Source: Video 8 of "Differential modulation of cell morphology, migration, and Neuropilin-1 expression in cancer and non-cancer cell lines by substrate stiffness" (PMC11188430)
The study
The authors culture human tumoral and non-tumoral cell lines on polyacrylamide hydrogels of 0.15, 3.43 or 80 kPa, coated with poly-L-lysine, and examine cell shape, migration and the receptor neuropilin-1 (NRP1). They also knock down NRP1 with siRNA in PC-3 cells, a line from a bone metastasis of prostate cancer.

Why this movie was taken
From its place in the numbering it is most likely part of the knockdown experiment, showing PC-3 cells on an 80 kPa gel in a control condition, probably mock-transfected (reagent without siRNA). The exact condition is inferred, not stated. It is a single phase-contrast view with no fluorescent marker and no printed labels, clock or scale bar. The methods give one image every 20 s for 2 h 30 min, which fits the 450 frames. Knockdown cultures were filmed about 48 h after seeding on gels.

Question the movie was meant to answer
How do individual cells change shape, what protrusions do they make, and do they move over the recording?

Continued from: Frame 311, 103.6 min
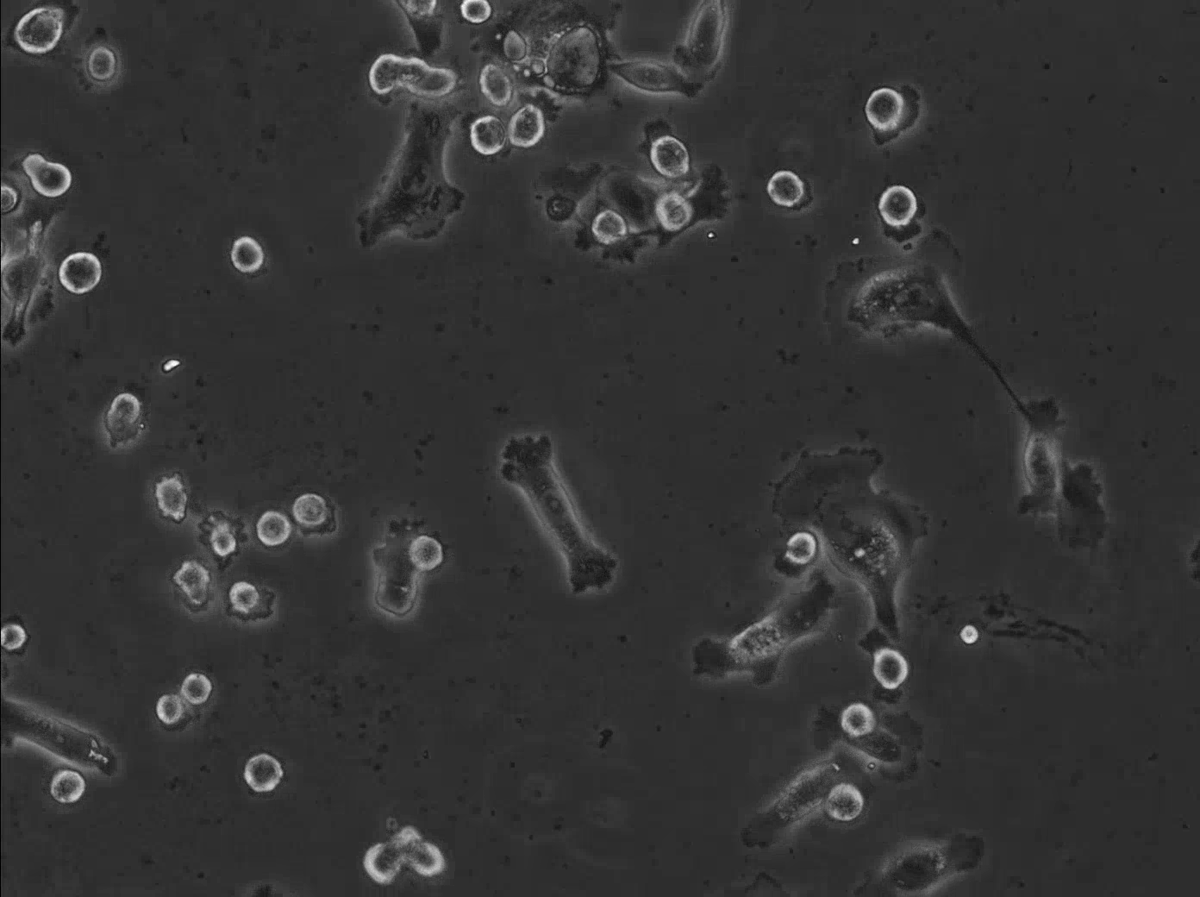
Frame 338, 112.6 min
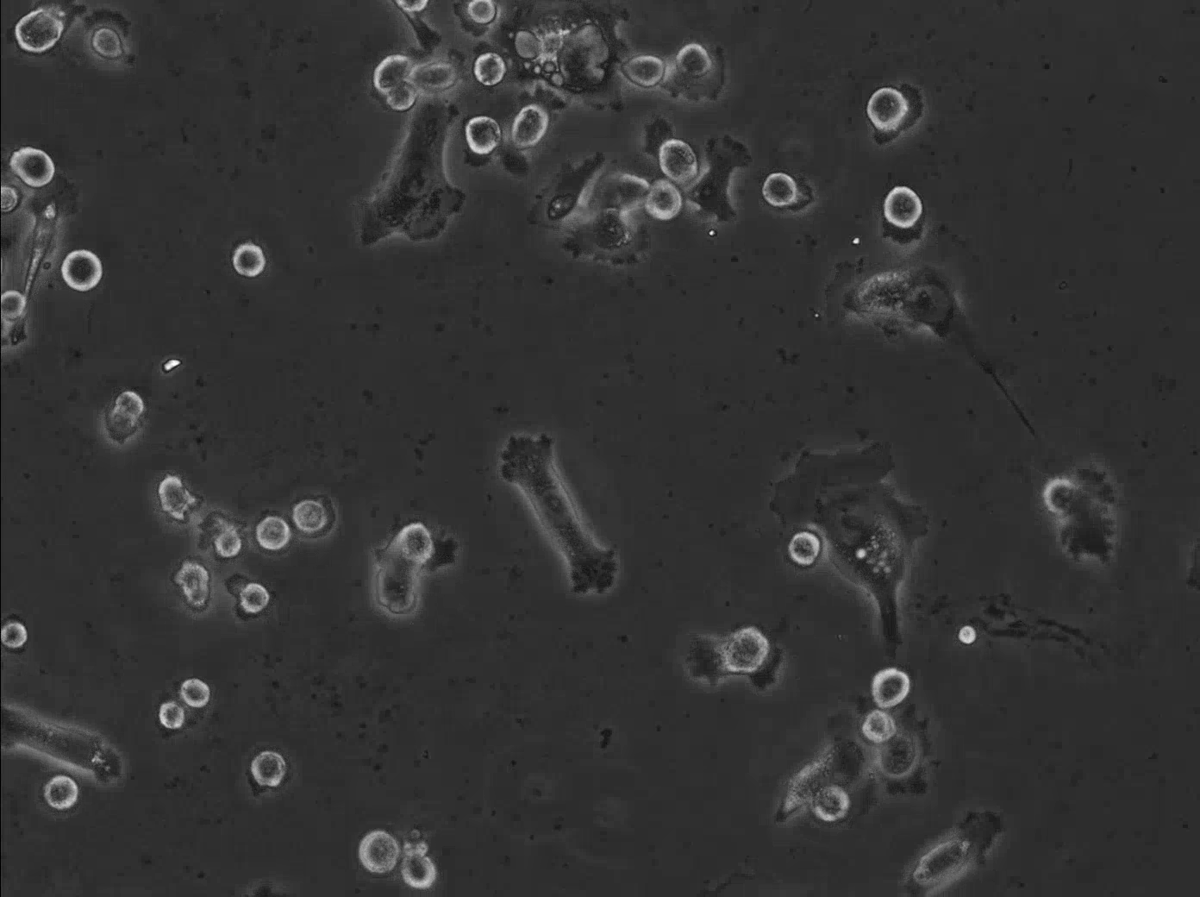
The granular cell left of the flat neighbour lets go once more, the fourth time in this movie. It released at about 3, 20.7 and 75 min and respread after each; now its inner end narrows by 106.6 min and by about 108 min it is a rounded mass against its outer lamella. Every time, the end facing the flat neighbour failed and the outer lamella held, so spreading probably rebuilds tension until the weaker end gives way.

At the right, the spindle touching the large cell's strand recoils in the same interval, coming to rest against the lobed patch. Its halo then fades as it begins to flatten into the patch, so the patch is probably its own lamella. The large cell's strand stays taut but now ends on open gel.

The lower-edge division separates: by 106.6 min there are two unequal round bodies, and the small third lobe, beside the smaller body, breaks down into two bleb-like vesicles by about 109 min. Asymmetric two-way division with blebbing fits best, though a third daughter that failed to survive cannot be excluded.

In the upper group, one elongated cell rounds by 106.6 min while a round one flattens by 108.2 min. The earlier daughters remain round and the central spindle anchored.

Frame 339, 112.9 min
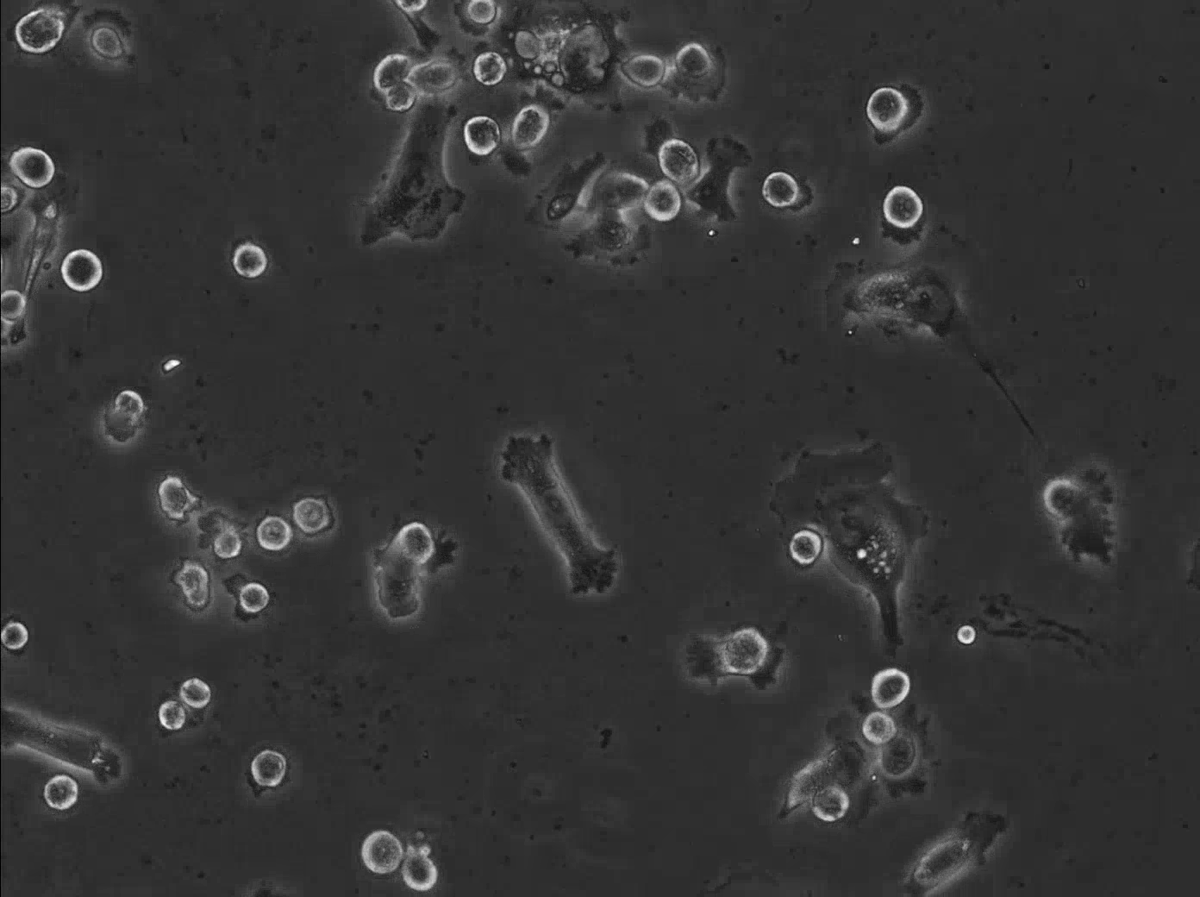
The cells hold their shapes over this single 20-second step, with no release, division or travel visible. That is expected when no adhesion fails, because a recoil takes tens of seconds once it starts and spreading takes minutes, so adhesions are simply balancing myosin tension for now. The large cell at the right keeps its taut strand, the recoiled spindle stays against its lobed patch, and both fans of the central spindle hold.

The round cells of the left-hand cluster also keep their outlines, so none has visibly begun to attach and spread. The two unequal bodies at the lower edge remain side by side with their small vesicles, and the earlier daughters are still round.

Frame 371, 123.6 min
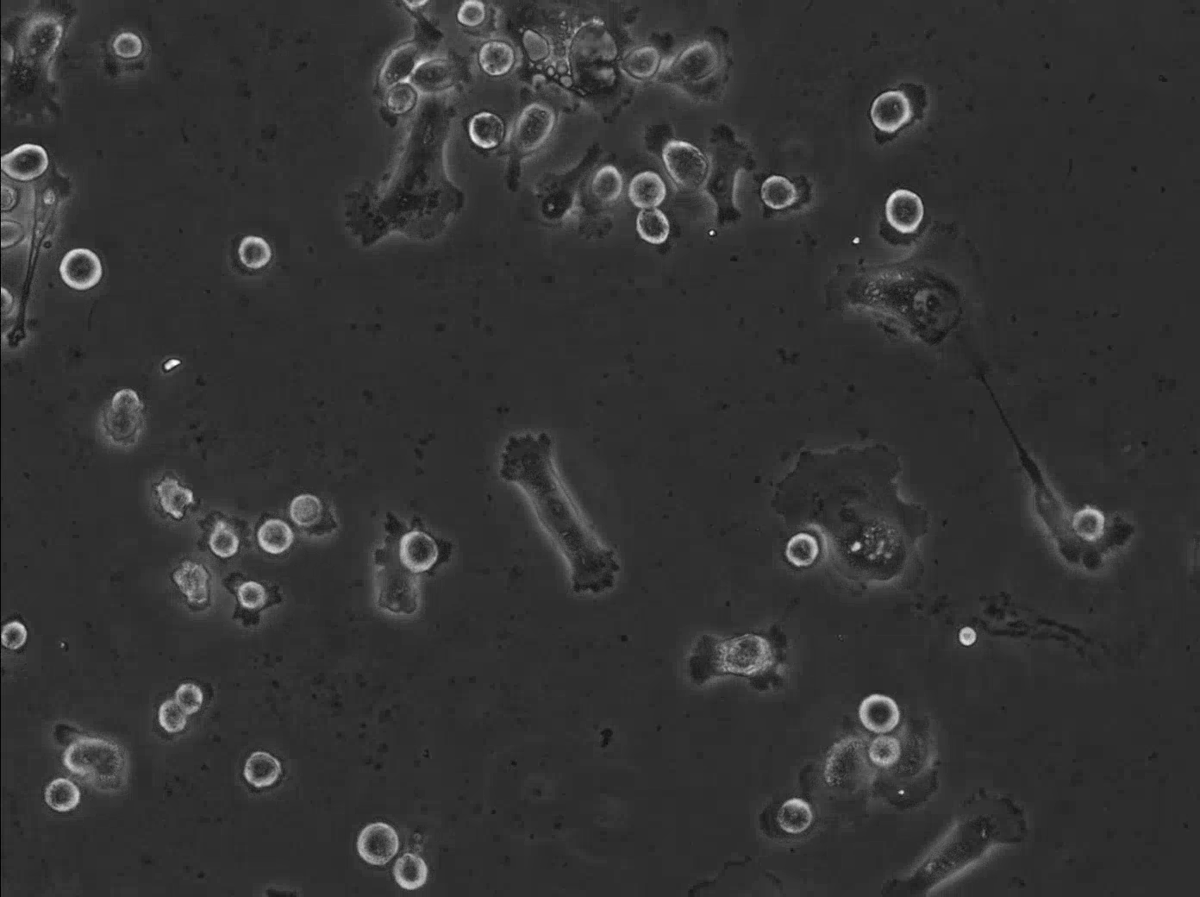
The flat neighbour releases its rear without travelling. Its dark tail thins to a point by about 119 min and is gone by 121.9 min, leaving the granular centre rounded off behind an almost stationary scalloped lamella. The broad front probably holds enough adhesions to absorb the tail's contraction without rounding up. By contrast, the long spindle at the left edge loses its outer end between 116.6 and 118.3 min, collapses toward its inner end, then begins to flatten.

At the right, the large cell's strand thickens at its far end from 118.3 min and becomes continuous with a sheet reaching the lobed patch, while the rounded cell becomes a sphere there. Either the large cell has regrown this protrusion or the smaller cell has spread along it, so my attribution of the patch is again uncertain.

In the upper group, two spread cells round up by 118.3 min. At the upper left, one cell flattens as its neighbour rounds. The earlier daughters remain round and the central spindle anchored.

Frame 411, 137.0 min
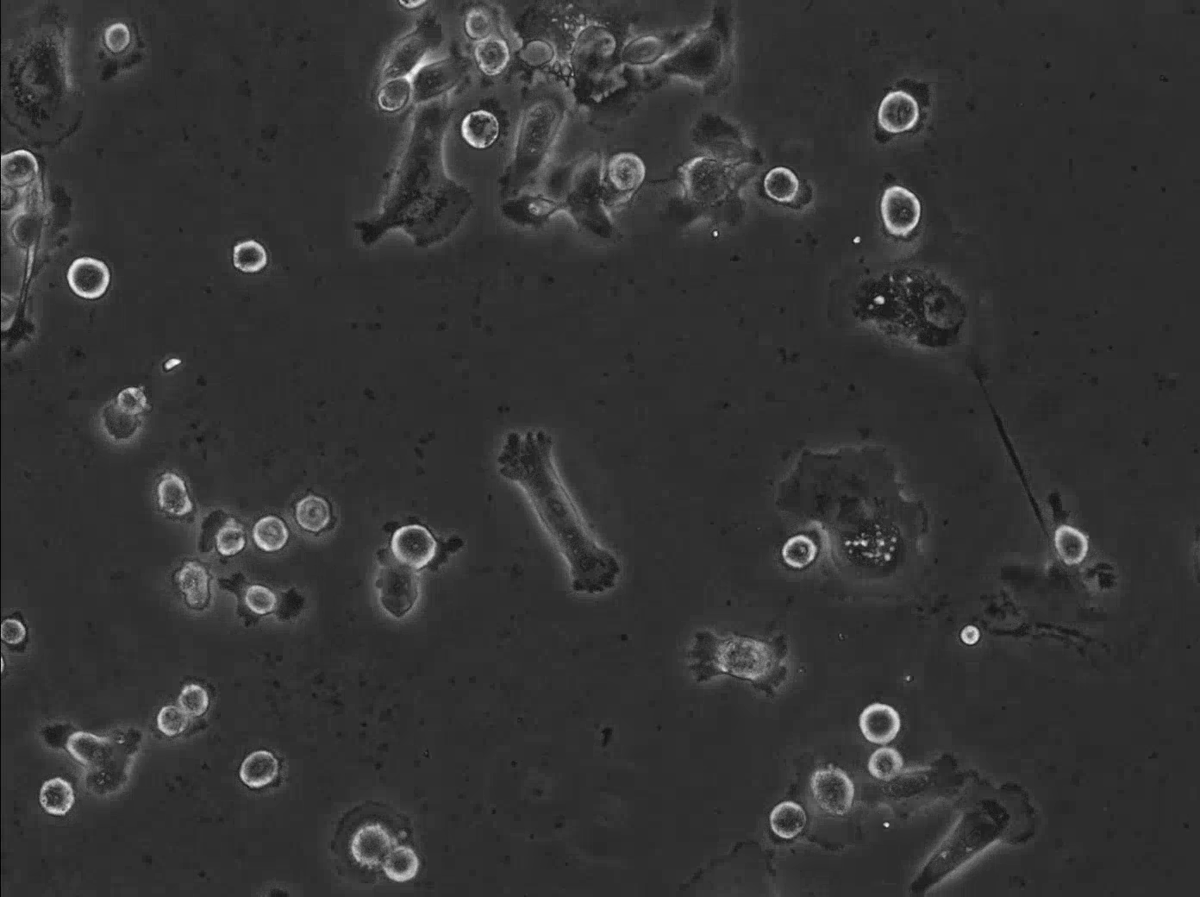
Spreading outweighs release in the upper group. One round cell loses its halo and flattens by 128 min. The large oval cell nearby follows from about 130 min, becoming granular and lobed across its already spread neighbour, so contact does not prevent spreading here, although their overlap hides which cell owns each lobe. Actin-driven edge growth with falling cortical tension probably explains this.

The lower-edge pair presses together by 130 min, and by 137 min a thin, dark lamella surrounds the larger body. It is therefore alive and reattaching about half an hour after separating, which supports division. The earlier daughters remain mostly round.

A cell near the left edge rounds by 130.3 min and reopens a lamella by 137 min, a full cycle within minutes. At the right, the strand's thickened end thins again as the small cell pulls back toward it above a dark sheet, leaving ownership unresolved. The flat neighbour accumulates bright granules, probably vesicles, without travelling; the central spindle remains anchored.

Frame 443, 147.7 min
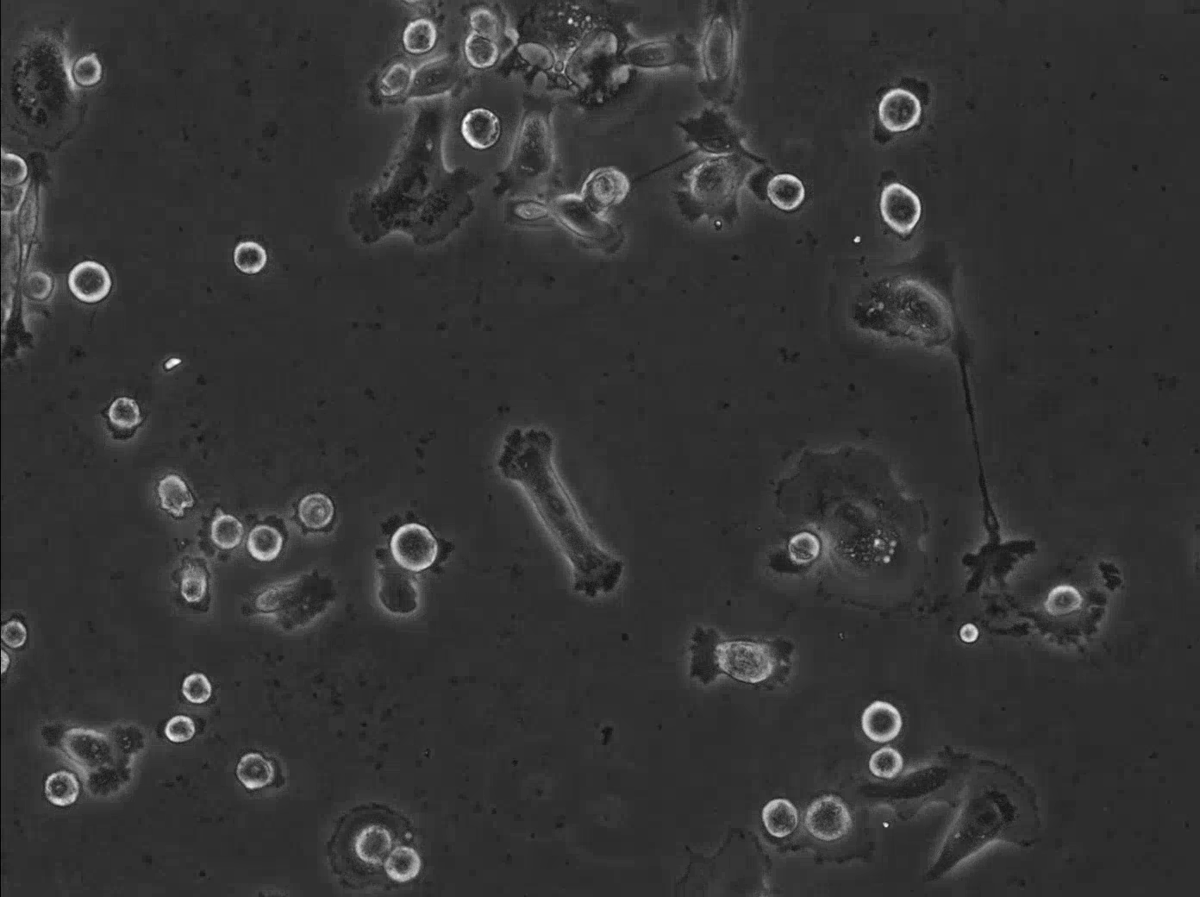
The large cell at the right regains a front at the end of its strand, which helps settle the ownership question. By 140.6 min the strand has swung away from the small cell and ends in a compact dark sheet. This sheet splits into a lobed fan by 144 min, and the cell body thickens on the strand side. Renewed actin assembly at a tip under tension probably explains this. The small cell moves away and flattens by 146 min into its own lobed patch, which spreads onto the trail left earlier by the flat neighbour. Between 146.3 and 146.7 min it lets go on the side facing the large cell and thickens abruptly, so fan and patch probably belong to different cells.

Spread and recoil continue elsewhere. In the left-hand cluster, a cell with two lobed ends flattens into a granular spindle, while near the lower right an oval cell becomes a sphere between 144 and 146 min. Two round cells at lower left, probably the earlier daughters, move apart without spreading. The lower-edge pair keeps its lamella. The central spindle has lengthened by about a quarter since the start while its centre has hardly moved, showing that persistent protrusion need not produce travel.

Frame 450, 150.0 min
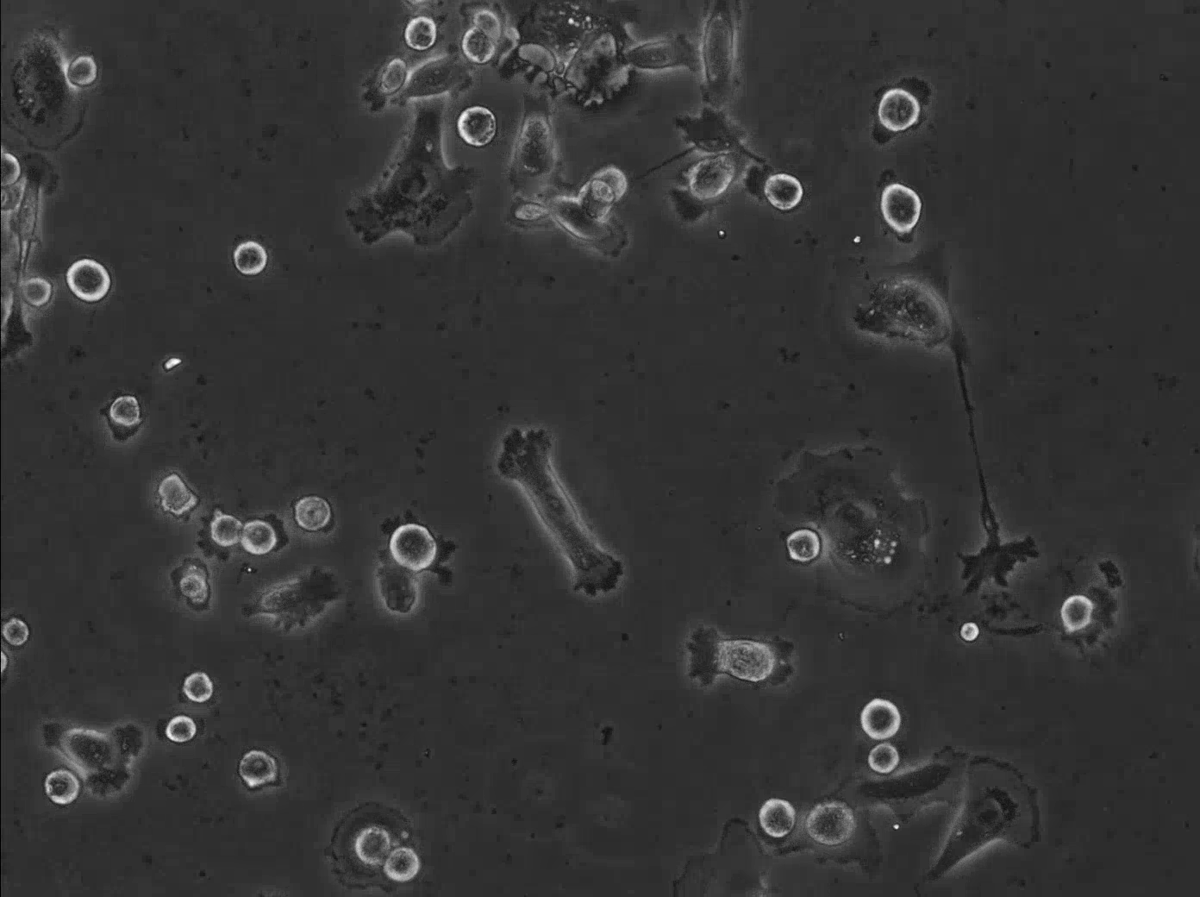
The small cell at the right ends the recording by following its earlier release with a short slide. Already thick when this interval begins, it is round by 148.0 min and shifts less than half its diameter toward its outer lamella. The surviving attachment probably pulls it in that direction. The dark strip left beside it is what remains of the trail shed much earlier by the flat neighbour, on which the small cell had spread. The large cell's fan stays fixed at the end of its strand, which further supports separate ownership.

The round cell against the flat neighbour loses its small dark lamella by 149.0 min, while the flat sheet beside it holds. In the upper group, a lobed cell withdraws most of its fringe and thickens into an oval. A granular cell in the left-hand cluster flattens further, so opposite transitions coexist to the end.

Over the whole recording, these cells repeatedly protrude, recoil and respread, but mostly make short steps. The central spindle stays anchored, so weak or unevenly placed adhesion, rather than lack of protrusion, probably limits travel.

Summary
These isolated PC-3 cells behave as a contest between protrusion and tension. Cells extend lobed or sheet-like lamellae over minutes, probably by branched actin assembly. An end then often lets go within tens of seconds and the body recoils into a sphere, probably because myosin pull exceeds weak adhesion. The elongated, later granular cell beside the flat neighbour shows this best: it released at about 3, 20.7, 75 and 107 min, each time losing the end facing that neighbour while its outer lamella held, and respread after each. Two other recoils, at about 60 and 66.5 min, carried cells toward a neighbour, so contact repulsion is not a general explanation. The flat neighbour rebuilt a front on the side it already faced, lost its rear and travelled from about 13 min, leaving strands behind, then stalled and spread into a broad disc. The large cell at the right spread partly, was round again by about 25 min, flattened from about 34 min, and drew out a protrusion that thinned to a strand, then regained a lobed fan at its tip by 144 min. One round cell divided at 52 to 57 min, and another probably divided, unequally, by 106.6 min. Spreading and rounding coexisted to the end.

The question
The movie answers the question partly. Shape change is clear: cells switch between round, bipolar and flat forms, and rounding is often reversible. Protrusions include lobed fans, thin sheets, tails and long strands (30.1, 69.8 and 150.0 min). Movement is mostly limited to short steps after release. The flat neighbour is the main exception, its body moving about five round-cell diameters in the first 70 min, more than half of that by 30 min, while the central spindle and many round cells stay nearly in place. Molecular causes cannot be seen, identities are uncertain in crowded groups, and without an identified comparison condition nothing follows about NRP1.

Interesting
The central spindle keeps two fans throughout and lengthens steadily, by about a quarter between 0.0 and 150.0 min, while its centre hardly moves. Balanced opposing fronts could trap it. The lengthening is measured, the force balance a guess; traction microscopy and laser ablation of one fan would test it.

The later dividing cell stayed spherical from about 15 to 95 min, then furrowed with a small third lobe that broke into vesicles. A delayed or abnormal mitosis is possible. The daughters of the 52 to 57 min division remain mostly round to the end, whereas the larger body of the later pair regains a lamella within about half an hour. Poor postmitotic adhesion is possible, as is poor health. I am confident of the first division, moderately of the second. Histone, centrosome and paxillin reporters, a viability dye and an integrin-ligand coating would help.

A cell in the upper group contains large, smooth-edged compartments (69.8 and 112.6 min). They could be vacuoles, engulfed cells or overlapping neighbours. My confidence in any one is low; confocal imaging with membrane, nuclear and LAMP1 markers would distinguish them.

